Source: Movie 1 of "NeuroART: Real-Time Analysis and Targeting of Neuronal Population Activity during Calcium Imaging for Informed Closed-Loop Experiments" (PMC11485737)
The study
The authors present software that reads two-photon images during acquisition, extracts each neuron's activity, ranks neurons by correlation with the population, and can drive a spatial light modulator for holographic photostimulation.

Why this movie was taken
To demonstrate stimulation during live imaging. It is a screen capture. Cells are cultured primary rat embryonic neurons (called hippocampal in the results, cortical in the methods) with lentiviral jGCaMP8s (calcium indicator, brighter when calcium rises) and the opsin stChrimsonR. Left: ScanImage controls and its live Channel 1 image. Right: NeuroART, with a time-averaged field and cell markers (rank 1 red, 2 green, 3 blue, 4 and 5 magenta; manually selected yellow), a Stimulate button, and ΔF/F traces for the most correlated cells (top) and selected cells (bottom). Methods give 920 nm imaging at 30 frames per second, a 90 × 90 µm field and 1,064 nm stimulation. Frame counters are shown; no scale bar is visible, and stimulation times are not given.

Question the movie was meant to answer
What happens to the displayed calcium traces when photostimulation is run from the software during imaging, and in which cells?

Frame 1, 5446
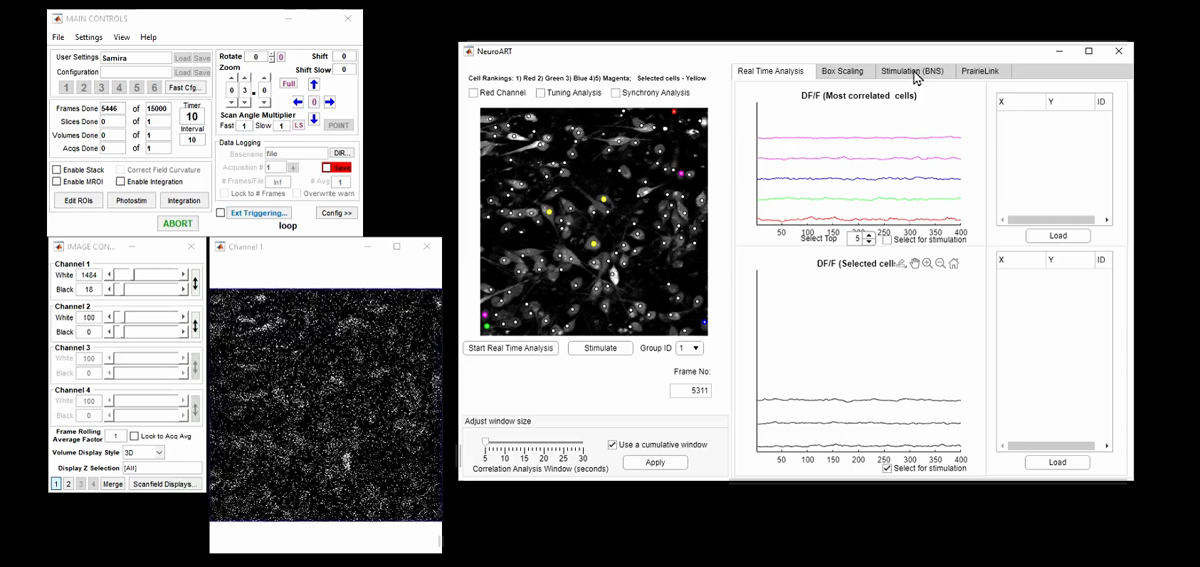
These are dissociated rat embryonic neurons that have regrown processes in culture, and the averaged field shows rounded and spindle-shaped somata joined by neurites. Each neuron holds a resting potential and very low cytosolic calcium. When it spikes, voltage-gated channels admit calcium, which binds jGCaMP8s and brightens it within tens of milliseconds, with a slower decay. Light opens stChrimsonR, a cation channel kept mostly at the soma, so stimulation at 1,064 nm should depolarize a chosen cell enough to fire it. The test is whether calcium then rises only in targeted cells or also in others, through synapses or stray light.

For now the network is quiet. All five top-correlated cells and the three manually selected neurons, which are ticked for stimulation, hold nearly flat ΔF/F across the 400-point window (about 13 s if points are frames), with no spike-like transients. The sparse live image fits dim resting indicator, though single frames are also photon-limited. With so little activity, the correlation ranks may reflect shared noise more than connectivity; several ranked cells sit at the field's edge. Steady traces also suggest that the 920 nm imaging beam is not driving obvious opsin-evoked firing in these cells. The analysis counter trails acquisition by 135 frames, about 4.5 s, so responses may appear late.

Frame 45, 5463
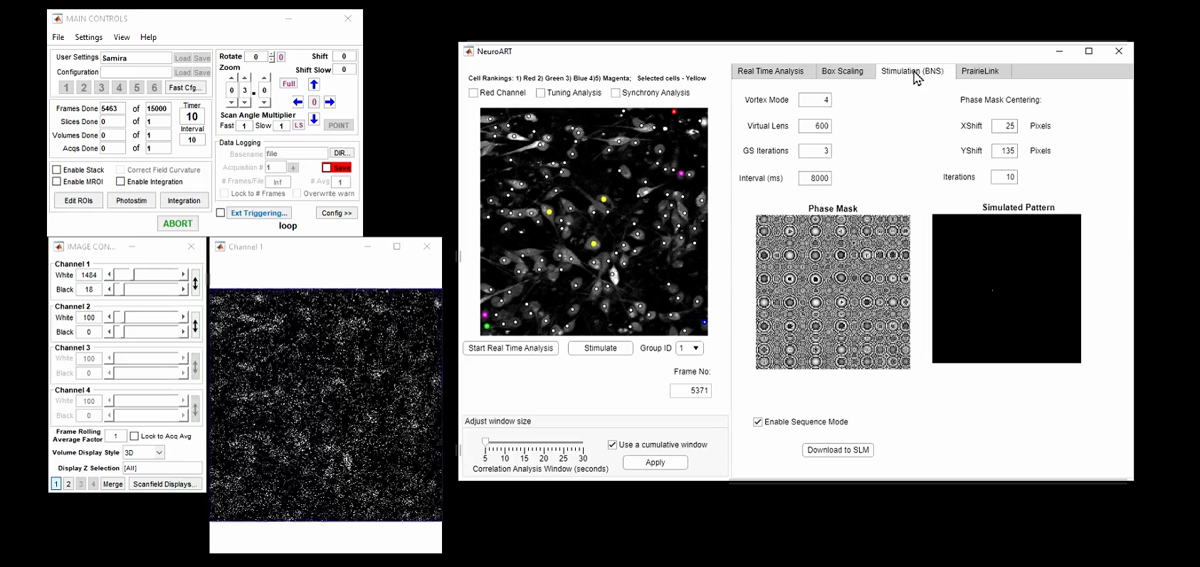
The neurons are still at rest, with no sign of a stimulated response. The last visible traces, analysed to frame 5341, stay flat in both the ranked and the selected cells. The stimulation page then hides them, so calcium in individual cells can't be judged, and the live image shows no clear brightening of a soma above its photon noise.

The settings suggest how the neurons will be driven. Sequence mode is on with an 8,000 ms interval, so targets will probably be lit in turn, and an iterations box reads 10, so the light will probably be repeated ten times. Eight seconds should let stChrimsonR close and jGCaMP8s return to baseline, so each rise could be assigned to one exposure. Vortex mode 4 probably shapes each spot into a ring, spreading light over more of the soma's membrane, where the opsin sits. The simulated pattern shows one tiny spot, which is not evidence of delivered light.

The earlier 4.5 s lag is not fixed: it has shrunk to 92 frames, about 3 s, with analysis advancing in 30-frame steps.

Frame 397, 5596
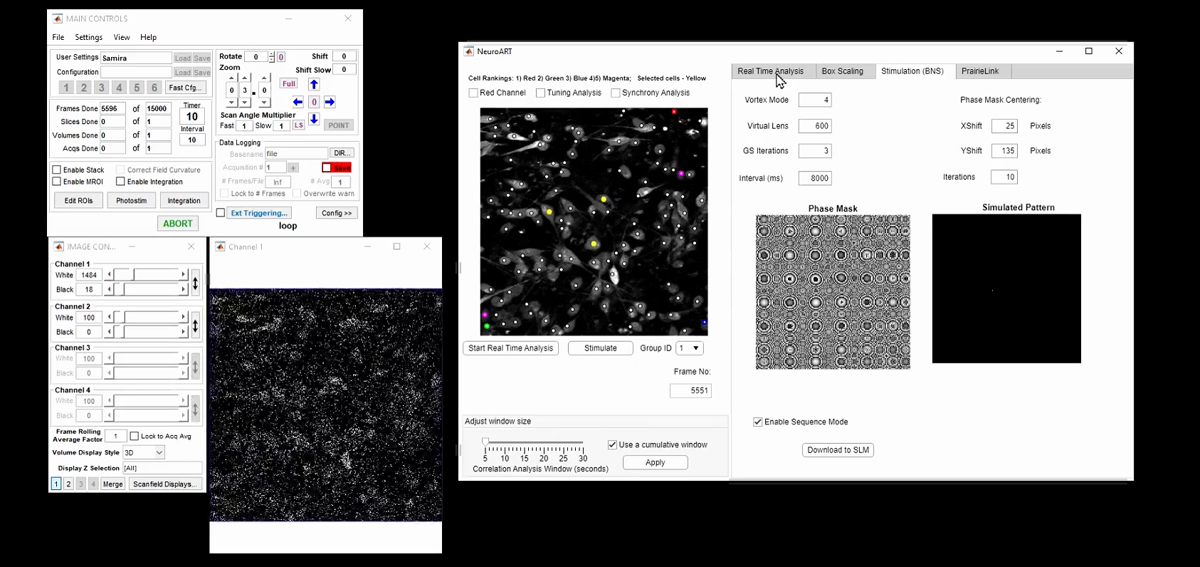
The targets show no stimulated response over these 133 frames, about 4.4 s at 30 frames per second, but the culture is not entirely silent. Two unselected, unranked somata, well away from the targets, brighten one after the other: the first roughly doubles from about 5486 and has faded much of the way by 5566, and the second doubles from about 5526 and is still fading at 5596. No light flood accompanies them and their neighbours don't change, so these look like isolated spontaneous calcium rises. Each lasts a few seconds, so prolonged firing, store release or a non-neuronal cell fits better than a single spike.

Another unselected soma, the brightest in the averaged field, stays steadily bright, which suggests abundant indicator or chronically raised calcium rather than a burst of firing. Among the three selected neurons the uppermost is the most visible, and it too holds steady.

The traces are hidden here, so no light delivery can be confirmed. The analysis now trails by only about 45 frames, 1.5 s, so the early 4.5 s lag was probably a temporary backlog, and evoked calcium should reach the traces sooner.

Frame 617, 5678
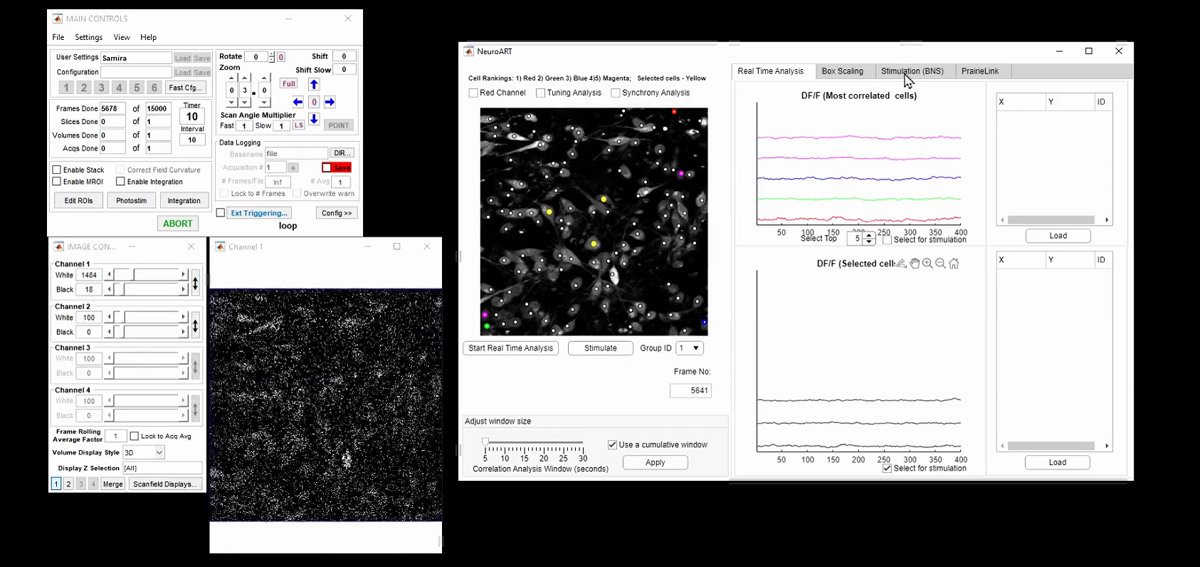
The selected and ranked neurons have stayed at rest, and the returned traces now cover the time when they were hidden. Small wiggles shift left by about 30 points for each 30-frame update, so points are frames, and the present 400-point window spans roughly frames 5241 to 5641, or 13 s. None of the three selected or five ranked cells shows a steep rise and slower decay, which makes an evoked response during the hidden period unlikely, though a weak, subthreshold depolarization would admit too little calcium to see.

One other cell is active: an unselected soma at the field's edge starts to brighten near 5606, roughly doubles by about 5646 and is still bright at 5678. Its neighbours don't follow, so this is probably a spontaneous calcium rise rather than network firing. Its climb over some 40 frames, more than a second, is slow for jGCaMP8s, so it probably follows a train of spikes or release from stores.

The pointer rests at the lower rim of Stimulate around this time, but the button shows no press and no light flood appears, so stimulation has probably not started. The uppermost selected neuron's trace lifts slightly near its end, no more than earlier wobbles.

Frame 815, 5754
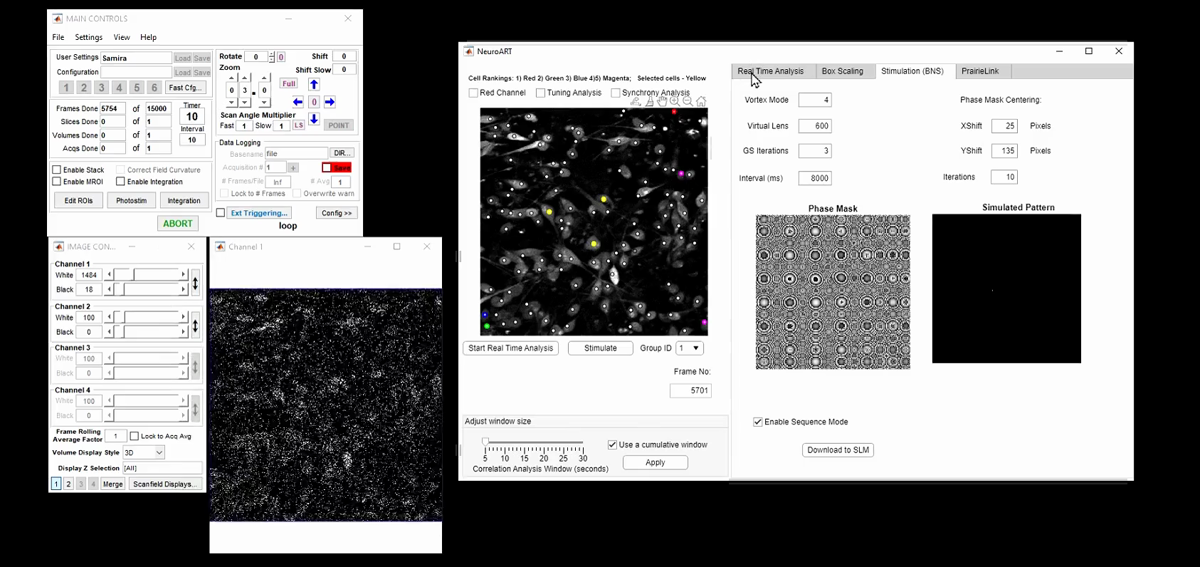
The targets give no sign of firing over these 76 frames, about 2.5 s. None of the three selected somata rises above photon noise, and the persistently bright unselected soma stays steady. The edge soma that had brightened on its own now fades through 5754 towards its resting level, without recruiting its neighbours. A calcium rise lasting more than 100 frames in one cell fits a slow spontaneous event, and the silence around it suggests that this culture is not bursting as a network before stimulation. With the traces hidden again, a small or brief response elsewhere can't be excluded, and the displayed phase mask and single simulated spot don't change, so nothing indicates that light was delivered.

Two ranked cells at the lower edge have traded places, rank 3 with one of ranks 4 and 5. Without visible calcium transients in them, their correlations are probably almost equal and set by small shared fluctuations, such as imaging noise. This supports the earlier doubt that the ranking reflects connectivity; synaptically shared bursts would give the ranks a firmer basis.

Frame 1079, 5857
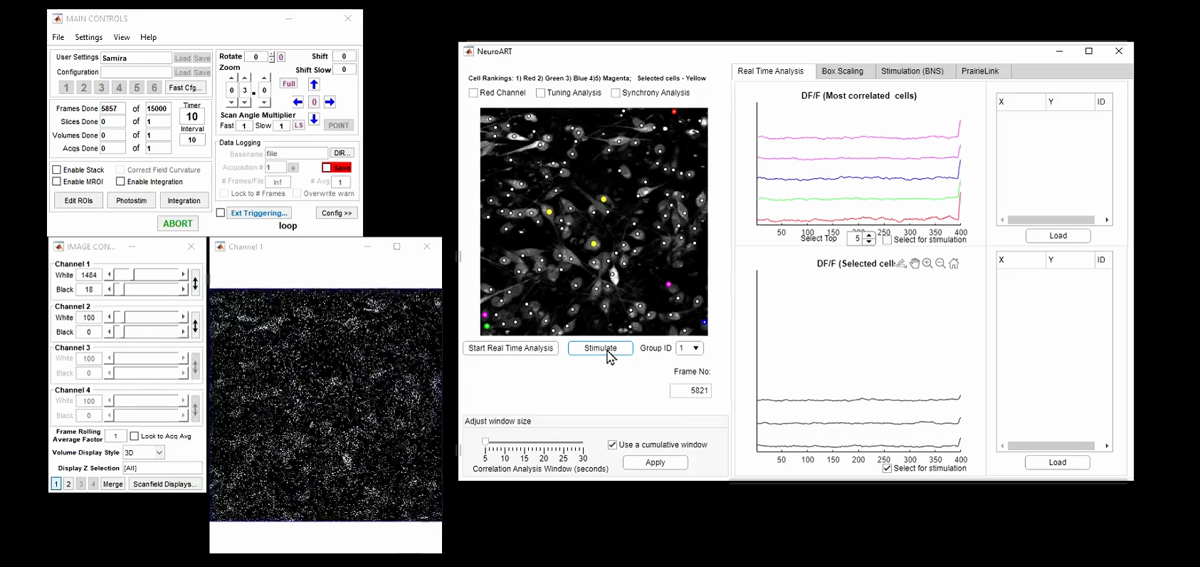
Stimulation light has now probably reached the culture, but the trace jump is not yet evidence of firing. Stimulate is pressed near 5825, and about 10 frames later the live image fills almost uniformly with signal, including the gaps between cells. The flood lasts roughly from 5836 to 5850 and is gone by 5854. Calcium is confined to cells, so a network burst should brighten somata and neurites, not empty spaces. Scattered 1,064 nm light or fluorescence it excites, reaching the detector, fits better. At 5857 the somata are no brighter than before the light, and most look slightly dimmer, so neither the targets nor their neighbours have yet gained much calcium.

All five ranked and all three selected neurons rise together in the last few points, although sequence mode should light targets in turn. The ranked, non-target cells rise most, rank 1 highest, perhaps because added background inflates ΔF/F in cells with a dim baseline. True jGCaMP8s responses may be hidden beneath; a rise that outlasts the flood and decays in the targeted neuron would reveal one.

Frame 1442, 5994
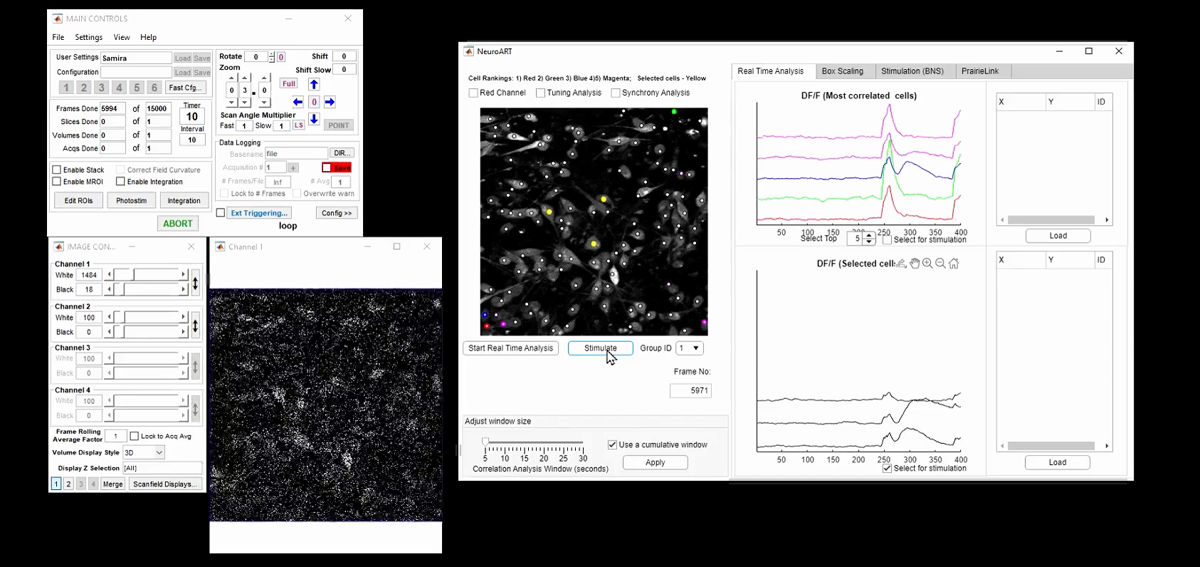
The neurons now show a real calcium rise, in many cells beyond the three targets. For about 10 frames after the flood no soma exceeds its earlier resting level. Many then brighten over some 40 frames while the gaps stay dark: by about 5900, 46 of 113 sampled cell positions exceed 1.5 times rest. In other work jGCaMP8s follows activity with a rise well under 100 ms (PMC10060165), so a climb lasting about a second reflects slowly building calcium, perhaps from recurrent firing or store release, rather than spikes locked to the light.

The targets differ. The left one doubles and is still almost doubled before the next exposure; the lower one doubles and returns to rest by then; the upper one doesn't rise. The selected traces match in that order: the uppermost shows only the sharp, shared light peak, the middle one climbs to a plateau, and the lowest makes a slow hump. The rank 3 cell also makes a hump. Such spread could mean synaptic recruitment or stray light opening stChrimsonR widely.

A second flood fills the live image from about 5977 to 5987, 140 frames after the first. The ranks reshuffle, probably because the shared artifact now dominates correlations.

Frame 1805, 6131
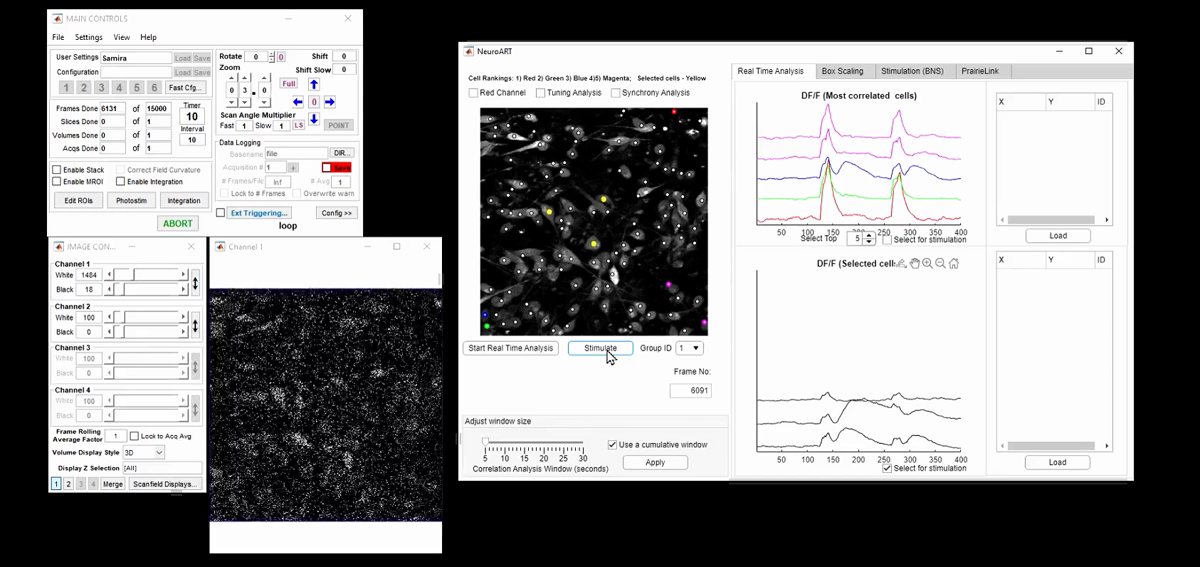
The culture responds more widely to the second exposure, which strengthens the case that light caused the first calcium rise. The field is dim just after the flood, at 5994, but many somata and some processes are bright by 6019 and 6042 while the gaps stay darker. Now 70 of 113 sampled positions pass 1.5 times rest, against 46 after the first light, including neurons that barely answered before. Earlier excitation may have left these cells primed, by residual calcium or strengthened network drive.

The lower target doubles again and is back at rest before the next light. The left target climbs to about 2.5 times rest and stays there, so its flatter middle trace need not mean a weaker response; a ΔF/F baseline that follows the raised signal would hide it. The upper target still shows little, so being a target doesn't predict the response. The rank 3 cell shows a hump again, while ranks 1 and 2 show only the sharp peak.

A third flood crosses the live image from about 6113 to 6127. The dim field at 6131 comes straight after it, so it is not simply calcium back at baseline.

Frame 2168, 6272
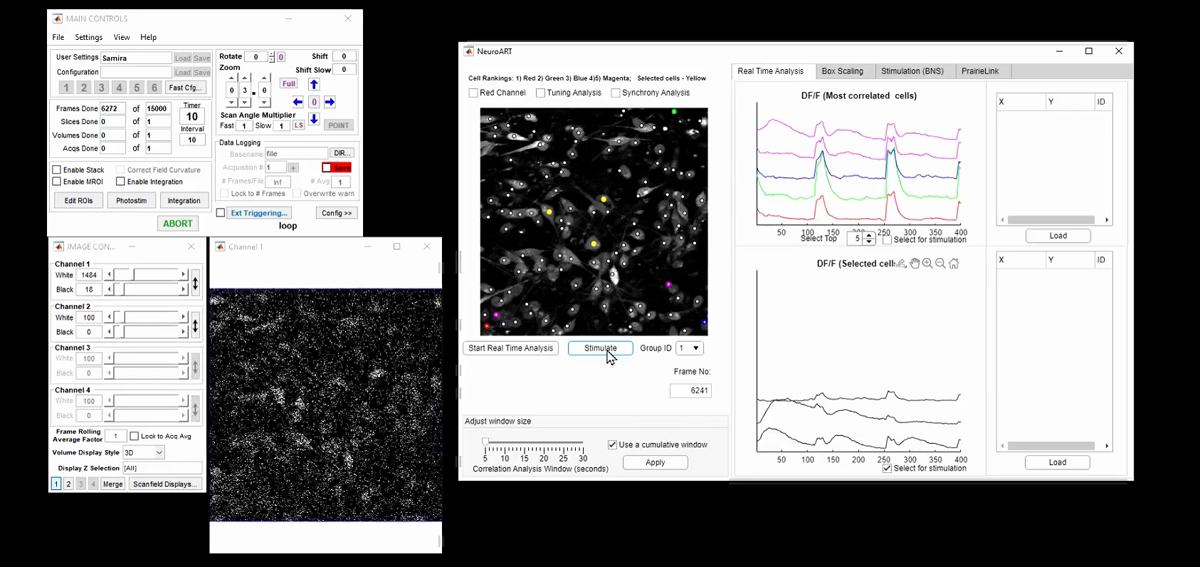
The culture answers the third exposure as broadly as the second, with 74 of 113 sampled positions above 1.5 times rest, so the light reliably excites a large population. Somata and processes are dim at 6131, just after the flood, bright across the field by 6155, and fade from about 6203. Cells that never respond lose only about a tenth of their signal after a flood and recover within some 20 frames, so detector recovery can't explain the doubling; calcium in responding cells really does build up after the light. Recurrent firing or slow release from stores fits this.

The lower target again doubles, with no decline from the first exposure, so its stChrimsonR shows no visible desensitization. The left target stays near 2.4 times rest although the middle trace sinks toward its baseline, which suggests that ΔF/F is being measured against a rising reference. The upper target shows little.

A fourth flood fills the field from about 6252 to 6266. The dimness at 6272 follows it directly, while the earlier fade from about 6203 to 6250 fits calcium removal.

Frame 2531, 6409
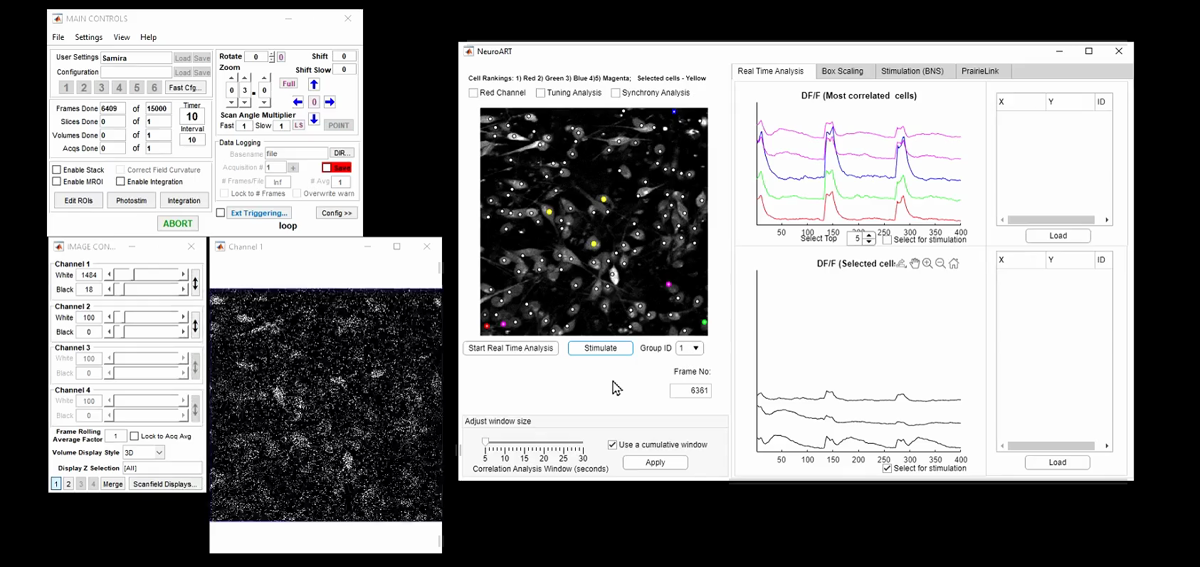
The culture has responded a fourth time, again in many cells beyond the three targets, so the network's excitability survives repeated exposure. Somata and processes are dim at 6272, bright by 6296 and still bright around 6315, then fade slowly, as expected for prolonged firing or slow calcium clearance. Before the next light many responders have not fully returned to their pre-stimulation level, so calcium is partly accumulating from cycle to cycle.

The lower target starts each cycle near rest, takes about 20 frames after the flood to reach twice its resting signal and then falls again. The left target stays more than doubled throughout, and the upper target barely changes. The selected neurons rise less in the traces than the ranked, non-target cells, several of which lie at the field's edge, where light artifact may dominate. The double-stepped shape of the shared peak, seen at about 6236 to 6261 in the traces, is probably mostly that artifact.

A fifth flood sweeps the live image from about 6392 to 6406, so the dim field at 6409 comes just after an exposure and does not show calcium back at baseline.

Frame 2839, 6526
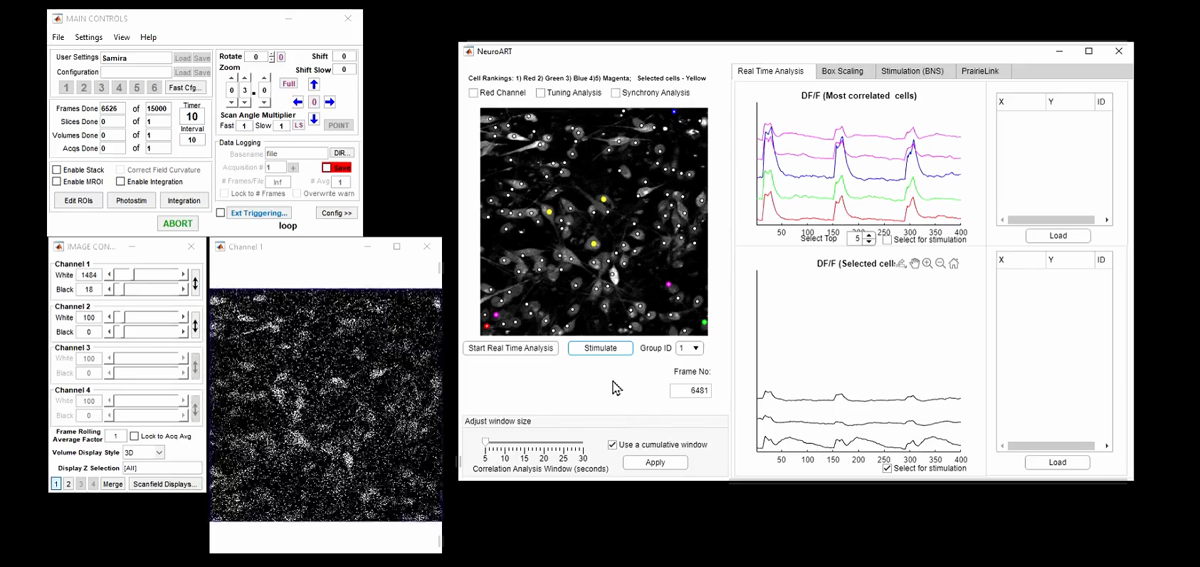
The culture goes through a fifth light-driven calcium cycle, again across a broad population rather than only the three targets. Somata and processes are dim at 6409, straight after the flood, bright by 6430 and 6459, and fade unevenly from about 6468 to 6526. Each exposure apparently still finds neurons able to admit calcium, and 78 of 113 sampled positions now pass 1.5 times rest.

The traces place this peak near 6371 to 6390 on the analysis counter, about 20 frames before the flood on the acquisition counter. That offset doesn't remove the calcium delay, because the live image alone shows somata brightening in the 10 to 40 frames after the flood ends.

The lower target doubles once more, so it shows no sign of opsin desensitization. The left target remains raised and changes little with each light, which suggests sustained calcium that further stimulation hardly increases. The rank 3 cell repeats a sharp peak that decays quickly, mostly light artifact.

If the interval really is 8 s, its roughly 140 frames imply about 17 frames per second, making my second-based durations too short.

